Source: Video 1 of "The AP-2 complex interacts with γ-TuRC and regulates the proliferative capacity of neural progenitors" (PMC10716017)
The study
The authors culture primary neural progenitor cells (NPCs) from the telencephalon of mouse embryos and ask what AP-2, best known as a clathrin adaptor for endocytosis at the plasma membrane, does in dividing progenitors. Other experiments delete its µ subunit or block clathrin.

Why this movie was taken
It is a live view of AP-2 inside an NPC without AP-2 deletion (wild-type mice were used for trafficking experiments), after 3 days in culture. The cell is co-transfected with AP-2µ-mCherry (red), which labels the µ subunit of AP-2, and γ-tubulin-GFP (green), which marks the centrosome; overlap of the two appears yellow. Single panel, with a text card at the start. The printed clock runs from 0 to 60 s; 61 frames suggest about 1 s per frame. Scale bar 5 µm. Live imaging at 37°C is described with a 40x oil objective and a camera-based microscope, though not specifically for this movie.

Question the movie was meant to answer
How do AP-2µ puncta behave over time, and where do they go, if anywhere, relative to the centrosome?

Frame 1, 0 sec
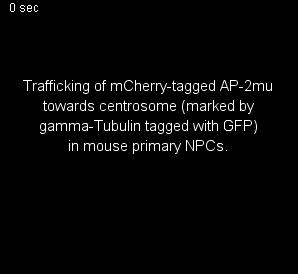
Neural progenitor cells of the embryonic telencephalon divide repeatedly to build the cortex, and their centrosome, where γ-tubulin ring complexes nucleate microtubules, organises both the interphase array and the spindle poles. AP-2 is a four-subunit adaptor (α, β2, µ2, σ2). In many cell types it binds PIP2 and cargo at the plasma membrane, recruits clathrin, and leaves the vesicle within seconds of scission. AP-2 puncta would therefore be expected mainly as coated pits that appear, linger for tens of seconds and vanish almost in place. In neurons, AP-2 also links autophagosomes to dynactin, and AP-2µ puncta move both ways along axons, preferentially toward the soma (PMC5385568). In a cell with a centrosomal array, dynein would carry such organelles inward toward the minus ends.

AP-2µ-mCherry and γ-tubulin-GFP together can separate these behaviours: pits should stay put, diffusing particles should wander, and motor-driven carriers should make directed runs, at about 0.4–0.5 µm/s in axons (PMC5385568) and perhaps faster between pauses. One minute at about 1 s per frame suits such runs. Signal overlap alone would not prove delivery, because carriers could merely pass above or below the centrosome.

No cell is visible yet, only a title card, so the progenitor's state is unknown. The card's "towards centrosome" is the authors' reading, still to be tested.

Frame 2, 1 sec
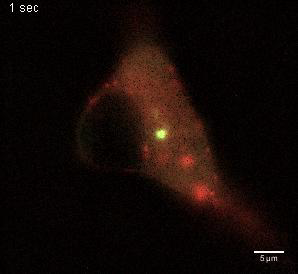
The progenitor is probably in interphase, with its microtubule-organising centre beside the nucleus. Both tagged proteins are largely excluded from a large rounded compartment, most likely an intact nucleus pushed to one side, and γ-tubulin-GFP concentrates in one compact focus next to it. Two unresolved centrioles could share that focus.

AP-2µ-mCherry fills the cytoplasm diffusely, probably as soluble adaptor or surplus tagged subunit. It also marks the thin cell edge around the nucleus, where coated pits could sit, and gathers in brighter bodies: one about 6 µm from the centrosome, and a cluster about 12 µm away at the base of a process. These look 1–2 µm wide, much larger than a single coated pit, so they may be AP-2-bearing organelles, clustered vesicles or overexpression aggregates, although defocus could enlarge them.

The centrosome's overlapping signal could be resident AP-2µ or channel bleed-through. With only one cell image so far, no movement can be judged.

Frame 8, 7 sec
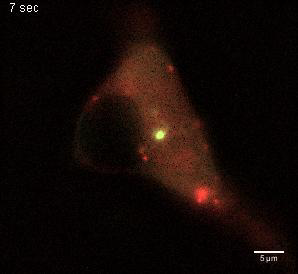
Most AP-2µ in the progenitor stays local over these six seconds, and no punctum can be followed into the centrosome. The body about 6 µm from the centrosome loses contrast and spreads into a haze almost where it stood. It probably moved above or below the focal plane. Uncoating or dispersal could also dim it, but puncta elsewhere sharpen over the same interval, which favours a depth change of the cell or focus. A faint AP-2µ punctum also shows about 2 µm from the γ-tubulin focus, on the side away from that body, for a single second at 5 s. It is too brief to call an arrival.

Two small AP-2µ puncta become distinct beside the nucleus, 4–5 µm from the centrosome, and others stand out at the cell margin, where coated pits are plausible. The large cluster at the base of the process barely shifts, so it is probably tethered or too bulky to diffuse far. Beside it lie two small satellites that hold their places: the nearer one fades while the one about 1.5 µm farther along the process sharpens. They trade visibility without moving, as separate structures at different depths would.

γ-tubulin-GFP remains a single, nearly stationary focus, giving a stable reference. Its overlap with AP-2µ was already present at the start, so it cannot be credited to an arrival seen here.

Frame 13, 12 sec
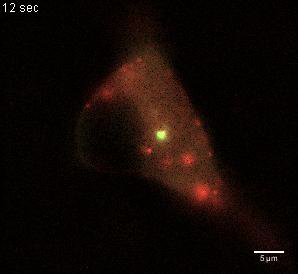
One AP-2µ punctum beside the nucleus gives the first hint of inward transport. From about 4.6 µm to 3.3 µm from the centrosome, most of its displacement comes in the last second, a step of about 1 µm. That abrupt move after near-standstill would suit a short dynein-driven run toward microtubule minus ends, but the punctum was too faint in between to be sure it is the same one, and it has not reached the γ-tubulin focus.

The larger body about 6 µm from the centrosome regains contrast in place. Its return supports the earlier depth explanation over uncoating or dispersal, and it makes no net approach. As it sharpens, the large cluster at the process base blurs, as expected if structures at different depths pass through focus.

A margin punctum stays bright and fixed for about four seconds, then weakens. It could be a membrane-anchored coated pit, though a focus shift could also dim it.

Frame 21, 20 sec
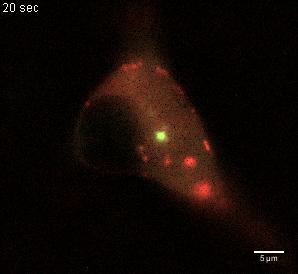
AP-2µ carriers show no net delivery to the centrosome over these eight seconds. The inward step suggested earlier is not sustained: beside the nucleus, the bright punctum is already back near 4 µm within a second, and two puncta become clear about 3.8 and 4.6 µm from the γ-tubulin focus, close to where a pair lay at the start. Neighbouring puncta were probably mistaken for one, though a short reversal by a carrier pulled by both dynein and kinesin is possible. A fainter punctum between the nucleus and the larger body persists about 4.5 µm out and slowly brightens. The larger body drifts about 0.4 µm outward, too slowly for a sustained motor run, and the centrosomal overlap shows no visible arrival.

The main change is at the cell margin. A faint AP-2µ patch just inside the edge sharpens from about 16 s into a rod nearly 2 µm long, aligned with the membrane. It could be adjoining coated pits, a clathrin plaque or a tubular endosome. Local AP-2 recruitment could brighten it, but other margin puncta and the nuclear border also sharpen, so a depth change probably contributes. At the process base, the large cluster stays put while its nearer satellite is lost, through merging or defocus.

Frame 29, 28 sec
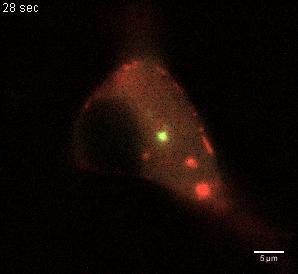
AP-2µ still makes no visible delivery to the centrosome. The small punctum between the nucleus and the larger body stays about 4 µm from the γ-tubulin focus, peaks at about 24 s after more than ten seconds in view, then is lost within about two seconds almost in place. Slow brightening and abrupt loss would suit a coated pit on the upper or lower membrane, but moving out of focus is as likely, because the process-base cluster sharpens as it disappears. Of the two puncta beside the nucleus, one remains distinct, through merging or loss from focus. The larger body keeps its distance of about 6.5 µm as it and the centrosome shift together by about 0.3 µm, so that motion belongs to the cell or stage rather than to transport.

The rod at the cell margin lengthens from about 2 to more than 3 µm, mostly in the last second, after a small punctum appears beyond its centrosome-side end around 24 s. It runs along the membrane, not inward. As it lengthens, its centrosome-side half gains more than twofold while the half nearer the process loses some signal. That redistribution suggests one structure extending, such as a tubular endosome, more than a flat plaque growing; neighbouring pits coming into focus remain possible.

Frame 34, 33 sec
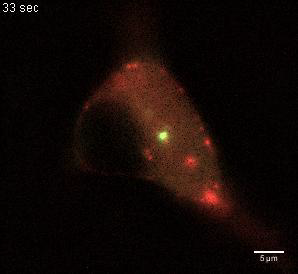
AP-2µ shows its clearest directed movement so far, and it is away from the centrosome. From about 29 s the large cluster at the process base travels roughly 1.8 µm toward the process, at about 0.4–0.5 µm/s, while the γ-tubulin focus and the cell edges move less than 0.2 µm and the larger body shifts about 0.4 µm the other way. That rules out cell or stage drift, and the steady steps would suit kinesin carrying an AP-2-bearing organelle toward microtubule plus ends. The rate matches that of AP-2µ puncta in axons (PMC5385568). It also dims and spreads slightly, and a small punctum appears beside it at 33 s, so a changing focal plane or rearranging members could contribute. The earlier idea that it is tethered no longer holds.

The margin rod is full length at 30 s but shortens within a second to a spot little more than 1 µm long, at its centrosome-side half, with a dim tail along its old course. That half doubles in signal as the process-side half loses about as much, so AP-2µ along the edge is redistributed rather than lost. This favours a tubule collapsing toward one end over a disassembling plaque or simple defocus, though tilting could still contribute.

Two puncta separate again beside the nucleus, about 4 µm from the centrosome, so neither was necessarily lost. None visibly reaches it.

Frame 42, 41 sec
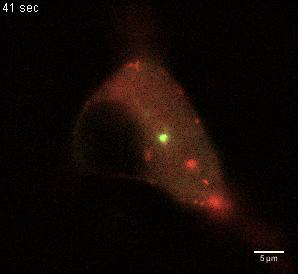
An AP-2µ punctum now shows the clearest inward movement so far. The small punctum that appeared beside the process-base cluster moves from about 12 to 10.2 µm from the γ-tubulin focus. It covers nearly 1 µm between 34 and 36 s, pauses for two to three seconds, then creeps inward again. Runs broken by pauses along a line toward the centrosome suggest a dynein-driven carrier, although it blurs at 34 s, so its identity across the fastest step is not certain. Meanwhile the large cluster continues outward, slowing to about 0.1 µm/s. Opposite motion by neighbours argues against cell drift and probably reflects different motors engaged on separate carriers.

A row of small AP-2µ puncta, about 1 µm apart, emerges from about 34 s along the cell margin beside the cluster and stays nearly in place. These are probably membrane-bound coated pits, newly assembled or uncovered as the cluster moves away. The larger body only shifts with the centrosome, and the perinuclear pair blurs into a streak still about 4 µm away. Another punctum sharpens at the nuclear border at 38–40 s, about 5 µm from the centrosome, then disappears, probably by leaving focus. The remnant of the margin rod fades by 37 s almost in place, through uncoating or defocus. No AP-2µ punctum has yet visibly reached the centrosome.

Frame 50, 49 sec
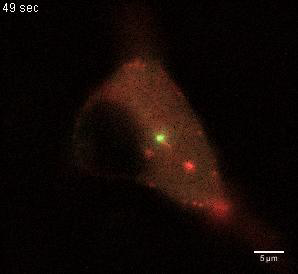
An AP-2µ carrier makes a sustained inward run and reaches the centrosomal area, the first apparent delivery of the movie. The punctum last seen 10.2 µm from the γ-tubulin focus becomes a streak trailing the larger body by 42 s, emerges on the centrosome side about 4.5 µm out by 44 s, pauses for roughly a second, then covers about 2 µm to 46 s. By 48 s it abuts the γ-tubulin focus. The fast phases, about 1.5–2 µm/s along a nearly straight path with a pause, fit dynein moving an AP-2-bearing vesicle or endosome toward microtubule minus ends, and are hard to explain by diffusion or a coated pit.

The carrier passes so close to the larger body that a different vesicle could have left it, though line and timing favour one carrier. At 49 s it is a short streak extending outward from the centrosome, perhaps a tubule or a carrier still moving. Docking is unproven, since it could lie above or below.

The larger body stays about 6.5 µm out, and the process-base cluster continues slowly outward, so inward transport is selective.

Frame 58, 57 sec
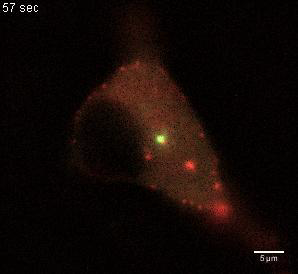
The AP-2µ carrier that ran inward appears to stay at the centrosome rather than pass by. Its streak shortens and dims from 49 to 53 s, and a small shoulder of AP-2µ remains within about 1 µm of the γ-tubulin focus through 57 s. A weaker shoulder lay on that side before the run, but the signal is now roughly twice as strong, without a matching change in γ-tubulin-GFP. Loss of elongation after arrival would suit a tubular carrier stopping among converging minus ends, perhaps joining pericentrosomal endosomes. Part of it could instead be leaving focus, so docking or fusion is still unproven.

No second delivery follows. The larger body swings out to about 7.3 µm at 52 s and back to 6.6 µm, the perinuclear signal jumps about 0.8 µm outward at 54 s, probably as one of the earlier pair fades and the other sharpens, and the process-base cluster has stopped advancing.

At the margin near the process, a second AP-2µ spot separates from a patch from about 50 s, brightens, and moves about 1.2 µm toward the process between 53 and 57 s, while the patch stays put. Steady steps of about 0.3 µm/s suggest fission with outward transport along the edge. Puncta also emerge along the cell edge around the nucleus from about 53 s. They are probably membrane-bound coated pits, but their near-simultaneous appearance favours a depth change over coordinated assembly.

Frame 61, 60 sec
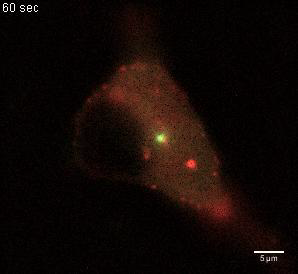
The AP-2µ carrier that ran inward still appears to be held beside the centrosome. Its shoulder stays within about 1 µm of the γ-tubulin focus to the end, at least as strong as a few seconds earlier, so the signal has persisted there for roughly 11 seconds since the streak was seen. This favours capture in the pericentrosomal region over a passing vesicle, but does not show fusion or cargo release.

No other carrier can be followed in. A faint AP-2µ spot shows about 2.5 µm from the γ-tubulin focus, on the side opposite the shoulder, at 58 s and is almost gone a second later. The larger body remains about 6.6 µm away, and the perinuclear punctum fades and elongates without approaching. The margin punctum that was moving toward the process advances about another 0.5 µm as it dims at 58 s, then is lost, while its stationary neighbour and a diffuse AP-2µ patch at the far nuclear border become clearer. Uncoating could explain the loss, but the process-base cluster also blurs, so a depth change is likely.

Over the minute, AP-2µ behaves as a mixed population: mostly local or margin-associated, with slow outward movement and one apparent fast delivery to the centrosomal area. Dynein is a plausible motor for that run, but this movie does not test it.

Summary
In this neural progenitor, probably in interphase, γ-tubulin-GFP marks one nearly stationary centrosome beside the nucleus, where microtubule minus ends would be expected to converge; in the study's companion movie of a wild-type progenitor, EB3 comets run mostly outward from the γ-tubulin focus. AP-2µ-mCherry is diffuse in the cytoplasm and also labels margin puncta, probably including coated pits, and a few larger cytoplasmic bodies. Until 28 s AP-2µ stays mostly local: a body remains about 6–6.5 µm from the centrosome, perinuclear puncta remain about 4 µm away, and many puncta come and go as focus shifts. A margin rod lengthens along the membrane by 28 s, then collapses to its centrosome-side half between 30 and 31 s. From 29 s the process-base cluster moves outward at 0.4–0.5 µm/s, then more slowly, stopping by the mid-50s. A neighbouring punctum moves inward from about 12 to 10 µm at 34–41 s, then apparently runs past the larger body at up to 1.5–2 µm/s and abuts the γ-tubulin focus by 48 s. AP-2µ remains beside the focus until 60 s. At 53–58 s a margin punctum moves toward the process. This bidirectional traffic suggests microtubule motors, probably dynein for the inward run.

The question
The movie answers this partly. AP-2µ puncta behave in several ways: most stay local, many margin puncta appear and fade almost in place, one cluster and one margin punctum move outward, and one carrier apparently reaches the centrosomal area. The inward run is best seen at 34–48 s; the 49 s frame shows a streak touching the γ-tubulin focus, and AP-2µ persists within about 1 µm at 60 s, about twice as strong as the faint shoulder on that side before the run. This supports the title card's "towards centrosome" for one carrier, not for AP-2µ puncta in general. The carrier's identity is uncertain near the larger body, and a two-dimensional view cannot prove docking. Overlap was present from 1 s, so it is not evidence of delivery. One cell cannot show how common this is.

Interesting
1. Neighbouring AP-2µ structures leave the process base in opposite directions (29–41 s). They may carry different motors or regulators. I am fairly confident of the opposite motion, but not of the motors. Tracking many carriers with labelled microtubules, before and after acute dynein or kinesin inhibition, would test this.

2. The inward carrier looks elongated at 49 s, then compact beside the centrosome. It could be a tubular endosome joining a pericentrosomal compartment, or an autophagosome, which AP-2 accompanies in axons at a slower 0.4–0.5 µm/s (PMC5385568). Confidence is low to moderate, because motion blur and defocus can stretch or hide it. Fast volumetric imaging with LC3, Rab5, Rab11 or transferrin, plus correlative electron microscopy, could identify it.

3. The margin rod reaches about 3.5 µm at 28–30 s and collapses toward one end within a second, with little change in its total AP-2µ signal. It might be an AP-2-bearing tubule rather than a clathrin plaque. Confidence is low to moderate: the redistribution fits one connected structure, but focus shifts could still reveal and hide adjoining pits. Imaging clathrin light chain with a membrane dye in fast z-stacks, using endogenously tagged AP-2 to exclude overexpression effects, would distinguish them.

